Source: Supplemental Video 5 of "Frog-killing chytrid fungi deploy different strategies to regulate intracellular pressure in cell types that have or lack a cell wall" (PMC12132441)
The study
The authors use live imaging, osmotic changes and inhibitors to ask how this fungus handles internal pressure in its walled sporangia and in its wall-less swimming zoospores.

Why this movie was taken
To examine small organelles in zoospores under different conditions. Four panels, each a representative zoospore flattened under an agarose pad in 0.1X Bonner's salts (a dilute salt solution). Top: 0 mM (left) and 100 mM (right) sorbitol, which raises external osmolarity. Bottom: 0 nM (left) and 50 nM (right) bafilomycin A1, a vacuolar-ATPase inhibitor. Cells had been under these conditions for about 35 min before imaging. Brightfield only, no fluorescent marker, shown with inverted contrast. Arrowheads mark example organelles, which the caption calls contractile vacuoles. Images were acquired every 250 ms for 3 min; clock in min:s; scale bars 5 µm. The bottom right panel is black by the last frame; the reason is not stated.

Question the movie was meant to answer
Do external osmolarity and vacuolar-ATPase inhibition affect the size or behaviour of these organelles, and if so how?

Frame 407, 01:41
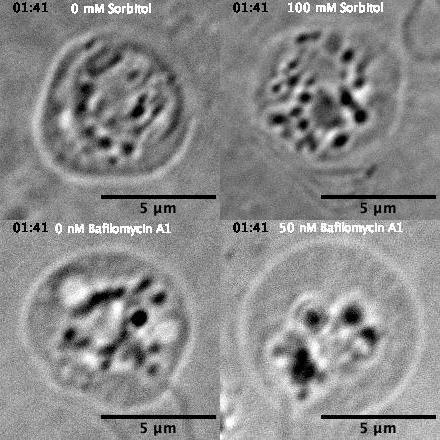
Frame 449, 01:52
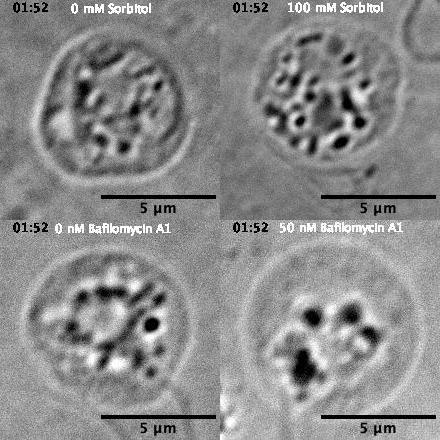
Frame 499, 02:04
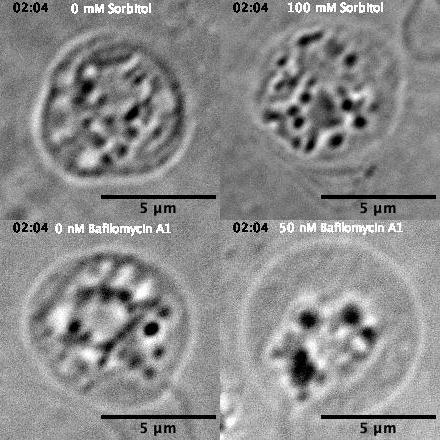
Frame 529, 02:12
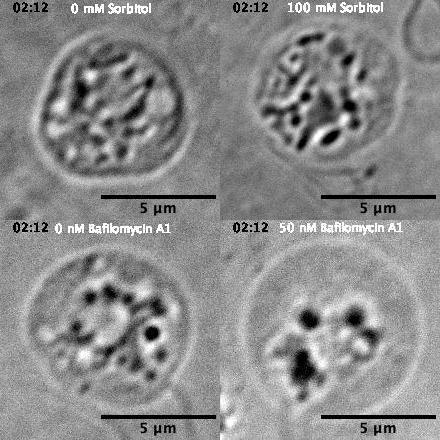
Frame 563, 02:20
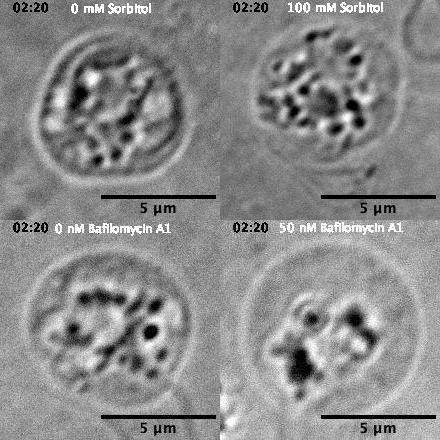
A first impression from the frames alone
Fusion of two vacuoles is followed by discharge after a similar short delay, so merging may prime release. Seen in frames and earlier notes: a two-lobed compartment becomes one round vacuole about 1.3 µm wide at 01:40 and collapses at about 01:45. Two touching vacuoles become one about 1.2 µm wide just after 02:30 and that is gone by 02:35. In the 0 mM sorbitol cell, a pair merges at 01:52 and is largely gone by 02:00-02:02. By contrast, the edge vacuole that rounded up without a resolved fusion just before 02:08 holds near full size until about 02:22. Inference: fusion could raise tension, bring release machinery or calcium, or bring the compartment to the cortex, so release would depend on a vacuole's history and not only its fullness. There are only two or three cases, and larger vacuoles may simply be nearer to release.

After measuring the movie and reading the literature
Merging vacuoles often empty soon, cause unproven
In flattened spores of the frog-killing fungus, water-pumping vacuoles sometimes merge; 4 of 8 timed mergers were half emptied within about 5.5 seconds, but the other 4 took roughly 10 seconds or more and 3 of 14 vacuoles with no visible merger were about as quick, so the movies do not show that merging triggers emptying.

Zoospores of this chytrid have no wall and pump out incoming water with contractile vacuoles. The reader noticed that when two vacuoles merge the product empties about five seconds later, and proposed that merging primes release. The decisive tests, volume-matched blinded timing in many cells, fast 3D imaging and blocking fusion, cannot be run on these movies.

The mergers are visible in 3 of 3 named cases. In the bafilomycin control two bodies become one at frames 401-403 and 601-603; in the sorbitol control at 447-449. The products, 1.30, 1.26 and 0.96 µm wide, lose half their area about 4, 4.5 and 5.5 s later. Brightfield cannot exclude overlap in depth.

The reader's contrast fails: the unfused vacuole said to hold near full size was still growing, from 1.04 to about 1.3 µm. I therefore timed 19 vacuoles. Five mergers took 4-11 s to half area and 14 vacuoles with no resolved merger 5-15 s. Four of five mergers, but only 3 of 14 others, were at or below 5.5 s. This favours the reader, yet is weak: p=0.057 pooled, 0.075 within cells. Against five unfused vacuoles that rounded abruptly (5-9.5 s) p=0.39, and without the named cases only 5.5 and 11 s remain. These samples are too small to show there is no effect, and I set classes and start times by eye.

Two observations count against priming. While the first merged vacuole emptied, an unmerged-looking one on the opposite flank emptied too, at half area by frame 421. In Video 3, 0 of 3 apparent mergers were followed by quick release; they persisted roughly 16, 9.5 and 10 s (by eye, with focus shifts). Together 4 of 8 mergers were quick. Video 4, at 5 s per frame, is too slow.

My preferred reading is inference: merging is one way to reach full size and round shape, after which release comes at a variable time that also differs between cells. What sets that time is untested. A few seconds of haste after merging in some cells is not excluded.

The source paper reports growth and largely asynchronous disappearance and plots areas; the text and Figures 2 and 3 give no merger timing, nor did keyword searches of the journal version. The nearest paper opened times single vacuoles in Dictyostelium without comparing merged and unmerged. Fusion between contractile vacuoles is the subject of a cited paper I could not open. What remains new is a handful of timed mergers in chytrid zoospores; the priming claim is not supported.

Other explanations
Likelihoods are rough and not exclusive, since causes may combine.
1. Size alone. For: the two fastest mergers were large (1.26, 1.30 µm). Against: no clear trend of delay with diameter across 19 vacuoles by eye on the plot, no fit run; a 1.30 µm unfused one took 14 s. About 20%.
2. Merging truly primes release. For: fastest two delays, 4 of 5 against 3 of 14, weak within-cell trend. Against: 11 s in the sorbitol control and roughly 10-16 s in 3 of 3 Video 3 mergers. About 15%.
3. Cell-level trigger emptying several vacuoles together. For: two instances, opposite flanks at f411-425 and adjacent vacuoles at f75-87. Against: most events look staggered and the paper says largely asynchronous; synchrony was not tested statistically. About 15%.
4. Overlap in depth, not fusion. For: brightfield only; Video 3 has focus shifts, so its mergers are less secure. Against: in the named cases two bodies become one rounder body within about 0.5 s. About 10% for those three, higher in Video 3.
5. Timing bias: a merger is a sharp clock start, slow filling a vague and early one. For: the difference is smaller against abrupt round-ups (p=0.39, n=5 and 5). Against: that sample cannot exclude a remaining effect. Likely contributes.

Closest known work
Nearest opened: PMC7262877 (Dictyostelium copine A, keyword passages). Same: times single contractile vacuoles from filling to expulsion. Differs: other organism, no fused/unfused comparison; mutants with larger vacuoles hold them longer.
PMC12132441 (opened) and PMC12818911 (keyword passages): same cells, growth and disappearance; no fusion timing found.
PMC9344532 (keyword passages): reviews filling, docking and kiss-and-run discharge in Dictyostelium. Its reference list names Wen 2009 on limiting 'homotypic fusion of Dictyostelium contractile vacuoles' (PMC2762145, tried, not in the open collection) and Essid 2012 on Rab8a and exocyst-mediated discharge (PMC3315810, not opened). From the title, fusion between contractile vacuoles is known; whether either paper times it against discharge is unchecked.
Left as new: only a few timed mergers in chytrid zoospores.

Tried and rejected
A Laplacian blob detector with linking gave tracks that jumped between vacuoles and halos. Threshold segmentation joined halos to vacuoles. Both rejected. Circle fitting was kept: it follows growth and collapse seen by eye, though some fits drift to neighbours after collapse. Left out: the upper-left rounding at f361-365 in the bafilomycin control, later two-lobed again (fusion or overlap unclear), and the vacuole at f681-721, a possible merger that had not reached half area when the movie ended, 10 s later. Both omitted cases would lengthen merger delays if counted. Video 3 mergers were timed by eye and not put into the statistics. Two unmerged Video 3 vacuoles were; the first, elongated before rounding at f33, may have had an earlier merger, and removing it was not tested. The merger at f305-317 in the sorbitol control is less sharp than the others; from its rounding (f333) it took about 7 s rather than 11 s.

